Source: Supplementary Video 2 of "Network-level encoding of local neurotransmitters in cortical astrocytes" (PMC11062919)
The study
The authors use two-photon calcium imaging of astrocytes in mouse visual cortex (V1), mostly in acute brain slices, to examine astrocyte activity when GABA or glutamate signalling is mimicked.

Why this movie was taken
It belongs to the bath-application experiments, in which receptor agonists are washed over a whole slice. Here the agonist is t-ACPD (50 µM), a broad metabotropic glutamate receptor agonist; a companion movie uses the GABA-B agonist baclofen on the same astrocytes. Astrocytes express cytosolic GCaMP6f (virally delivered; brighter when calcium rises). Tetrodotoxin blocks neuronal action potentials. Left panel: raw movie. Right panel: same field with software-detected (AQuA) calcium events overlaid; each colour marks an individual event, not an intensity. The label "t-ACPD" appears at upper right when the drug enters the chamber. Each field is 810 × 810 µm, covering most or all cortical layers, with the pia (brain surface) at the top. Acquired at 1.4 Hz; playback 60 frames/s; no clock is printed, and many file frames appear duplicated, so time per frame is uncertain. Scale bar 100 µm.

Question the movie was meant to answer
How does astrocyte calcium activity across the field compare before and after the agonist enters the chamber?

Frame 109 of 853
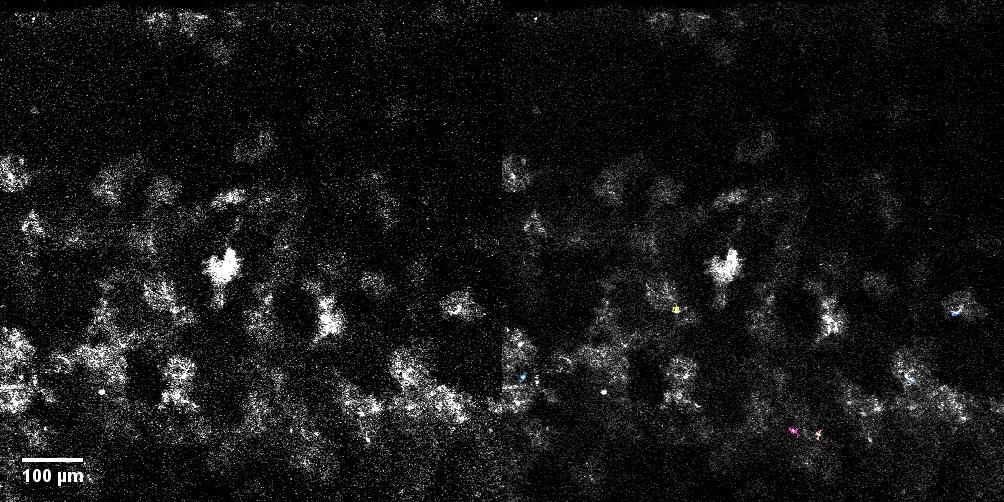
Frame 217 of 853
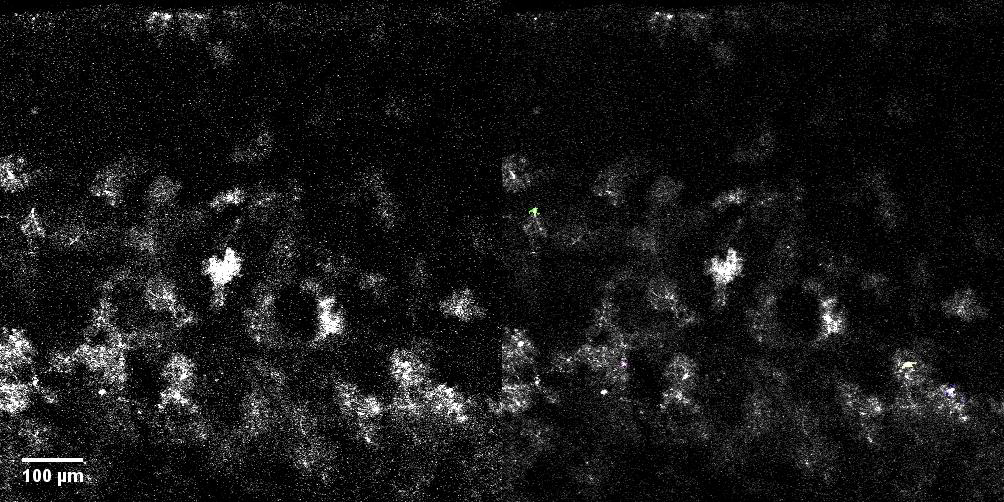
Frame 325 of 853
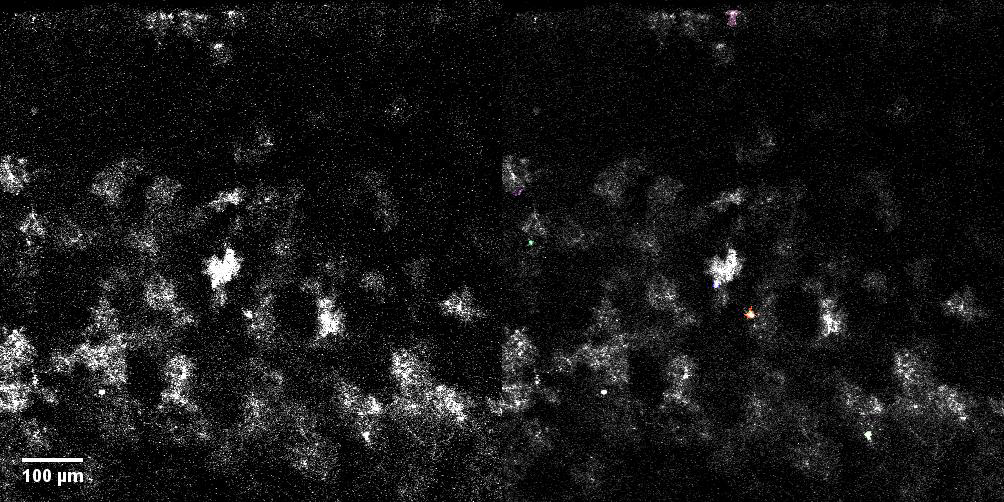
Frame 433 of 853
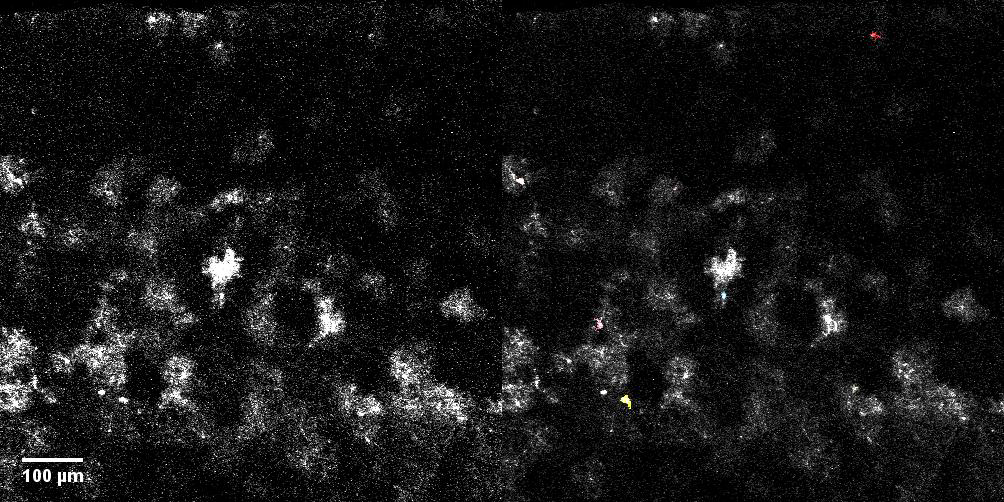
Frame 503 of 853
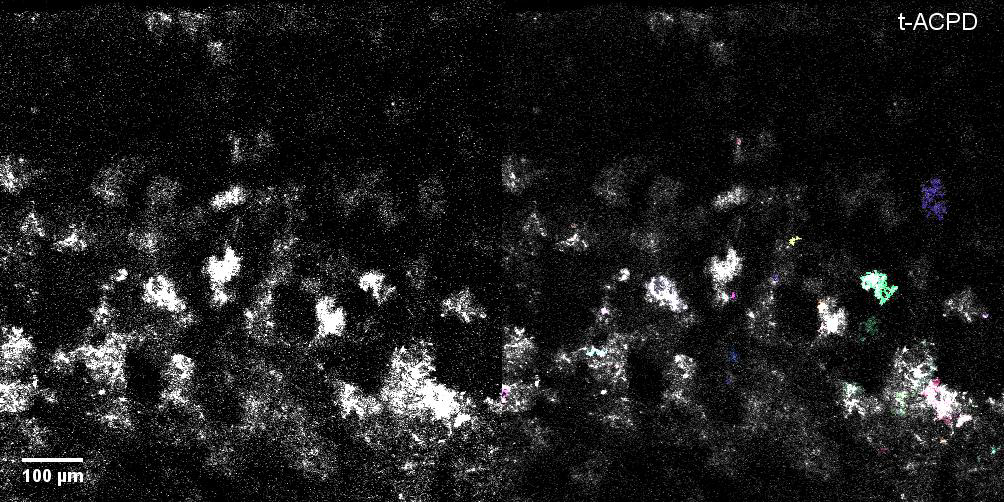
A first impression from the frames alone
The first mid-depth cell to respond is one that already fired often at baseline. Seen: before drug, AQuA marks several separate small sites inside or at the edge of this one dim territory (sampled frames 109, 147, 195, 366 and 414, each at a different spot). By 503 it is already a bright, nearly cell-wide event, while most mid-depth neighbours are still near baseline. The deep far-side cluster, the other early responder, also carried baseline events (frames 25, 98 and 220). Inference: spontaneous microdomain rate may reveal receptor level, store filling or IP3-receptor sensitivity, and so predict the order of recruitment by agonist. The notes treat latency and baseline firing separately and never link them. Only two groups are compared by eye, and a cell with easier detection could look both more active and earlier.

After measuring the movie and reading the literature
Busy cells do not answer the drug first
One often-active astrocyte does respond early to a glutamate-like drug, but across 93 cell territories in this one brain slice those that were busy beforehand responded no sooner than silent ones, and the first mid-depth cell to respond had no software-detected activity before the drug.

Astrocytes flicker spontaneously even when neurons are silenced. The first reader saw that one dim mid-depth astrocyte flickered often before t-ACPD arrived and then seemed the first of its depth to light up, and asked whether spontaneous activity foretells who answers first. The decisive tests, other slices and a repeat application, cannot be run here; within this slice the idea fails.

The cell itself is described mostly correctly. It carries ten coloured event fragments at several sites during baseline, and only 3 of 126 territories carry more [12, 14]. It responds early, reaching half its peak at frame 505 against a median of 515 for the 93 larger territories [12, 13].

It is not first. A cell beyond the moderately bright one reaches half peak at 491 and another at 499 [12, 33]; the overlay shows the first nearly filled while the named cell is mostly dim [11]. Neither had a single AQuA event in the baseline [14], although raw detection finds one and two small candidates [15].

Across 93 territories, event count and onset are unrelated: rank correlations are 0.05, 0.00 and -0.05 for three onset definitions, and stay near zero after brightness, area and position are removed [13]. Of 18 busy territories, 7 are in the earliest quartile and 7 in the late half; of 31 silent ones, 11 are in the earliest quartile [27]. A grid, the baclofen movie's baseline and the left mid-depth zone give no significant link [13, 15, 28]. Baseline rate does not predict baclofen onset either [15].

The null has teeth, within limits. A true correlation of 0.3 would be found in 80% of simulated runs, but one of 0.2 in only 45% [33]. Onset does vary with side of field, the right leading by a few frames [13, 27]; this may be drug arrival (inferred) and may help explain the early deep cluster. Counts rise with brightness, so bright cells look busier [13]. Some raw-pixel measures lean the other way, busier being slightly later, with partial correlations up to 0.22 and uncorrected p near 0.04 [13, 33]; I do not claim that effect. Locally, two of the three joint-first left-side territories are busy, which may be what caught the eye, but the two busiest there are mid-order [28].

The source paper plots baseline against evoked rate per cell [8], not latency. For uncaging it reports that overall baseline event rate did not alter responses, while the propagative fraction did [18, 22]. Earlier work ties resting calcium to response size, not order [29]. Receptor level and store filling were not measured, so no mechanism is tested.

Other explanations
1. Position, probably drug access (cause inferred). The right side is earlier: median 5-SD onset 503, 503, 499, 499 by x quartile; rho with x -0.37 and -0.30. May help explain the early deep right cluster; cannot explain the named cell on the left. Alexa 594 was imaged for drug arrival but is not in the movie. Contributor, about 0.6.

2. Detection bias. AQuA counts rise with baseline brightness (rho 0.52). Real for counting, about 0.8. Against it as cause of a link: brightness does not predict onset (rho 0.05 to -0.08), and no link remains to explain.

3. Baseline rate reveals receptor level or store filling and sets recruitment order. Against: all tests above. For: only the chosen cells. About 0.05.

4. Weak reverse effect (busier is later). Raw density with 5-SD onset rho 0.31, partial 0.21, p 0.042; strict raw z>8 with half rise 0.22, p 0.04. Uncorrected among dozens of tests; absent for AQuA counts; a noisy baseline raises an SD threshold, though that does not explain the half-rise value. About 0.15.

5. A small predicted effect missed. Bootstrap allows -0.27, and power at 0.2 is 45%. About 0.08.

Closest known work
Nearest, opened: PMC11062919, the source paper. Same preparation; overall baseline event rate does not predict neighbours' propagative responses to uncaged GABA or glutamate. Differs: uncaging, response probability. Left here: a null for bath t-ACPD recruitment latency in one slice, in line with it.

PMC7068654, opened by keyword passages: resting calcium correlates positively with peak and negatively with amplitude of DHPG-evoked and spontaneous astrocyte signals. Same: prior state shapes an mGluR response. Differs: resting level, not event rate; size, not order.

PMC5660282, opened by keyword passages: ATP-evoked responses vary in amplitude, duration and latency across cells and trials; argues that spontaneous and evoked events have different sources of variability, and excludes ROIs with spontaneous activity. Compatible; does not test the link.

PMC3893197 and PMC3201978: seen in search lists only, not opened. Six literature searches were made; none listed a paper linking baseline event rate to agonist latency in astrocytes.

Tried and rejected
Three onset definitions; AQuA fragment counts, AQuA occupancy at colour thresholds 10, 15, 30; raw detection at z 5, 6, 8, 10; counts and densities; mid-depth, deep, left and right subsets; a 24-px grid; baseline from the other movie; partial correlations; a power simulation. The most negative, i.e. supportive, values are rho -0.28 (p 0.15, left mid-depth, 28 territories including small ones), -0.31 (p 0.41, nine neighbours of the named cell) and -0.27 (p 0.065, deep, baclofen-movie AQuA baseline); none is significant. Unadjusted positive values reach rho 0.39 (p 0.006, raw density, deep) but fall to 0.16 (p 0.26) after controls.

The z>5 raw detector (2,772 events) is probably mostly noise, so stricter ones were used.

Limits: territories are a watershed of the peak response, some are fragments, and 17 and 21 were merged by hand; events are read from overlay colour, so pale ones may be missed and one may split; every second frame decoded; up to about 9% of pixels saturate at the peak; neighbouring territories are not independent; one slice.

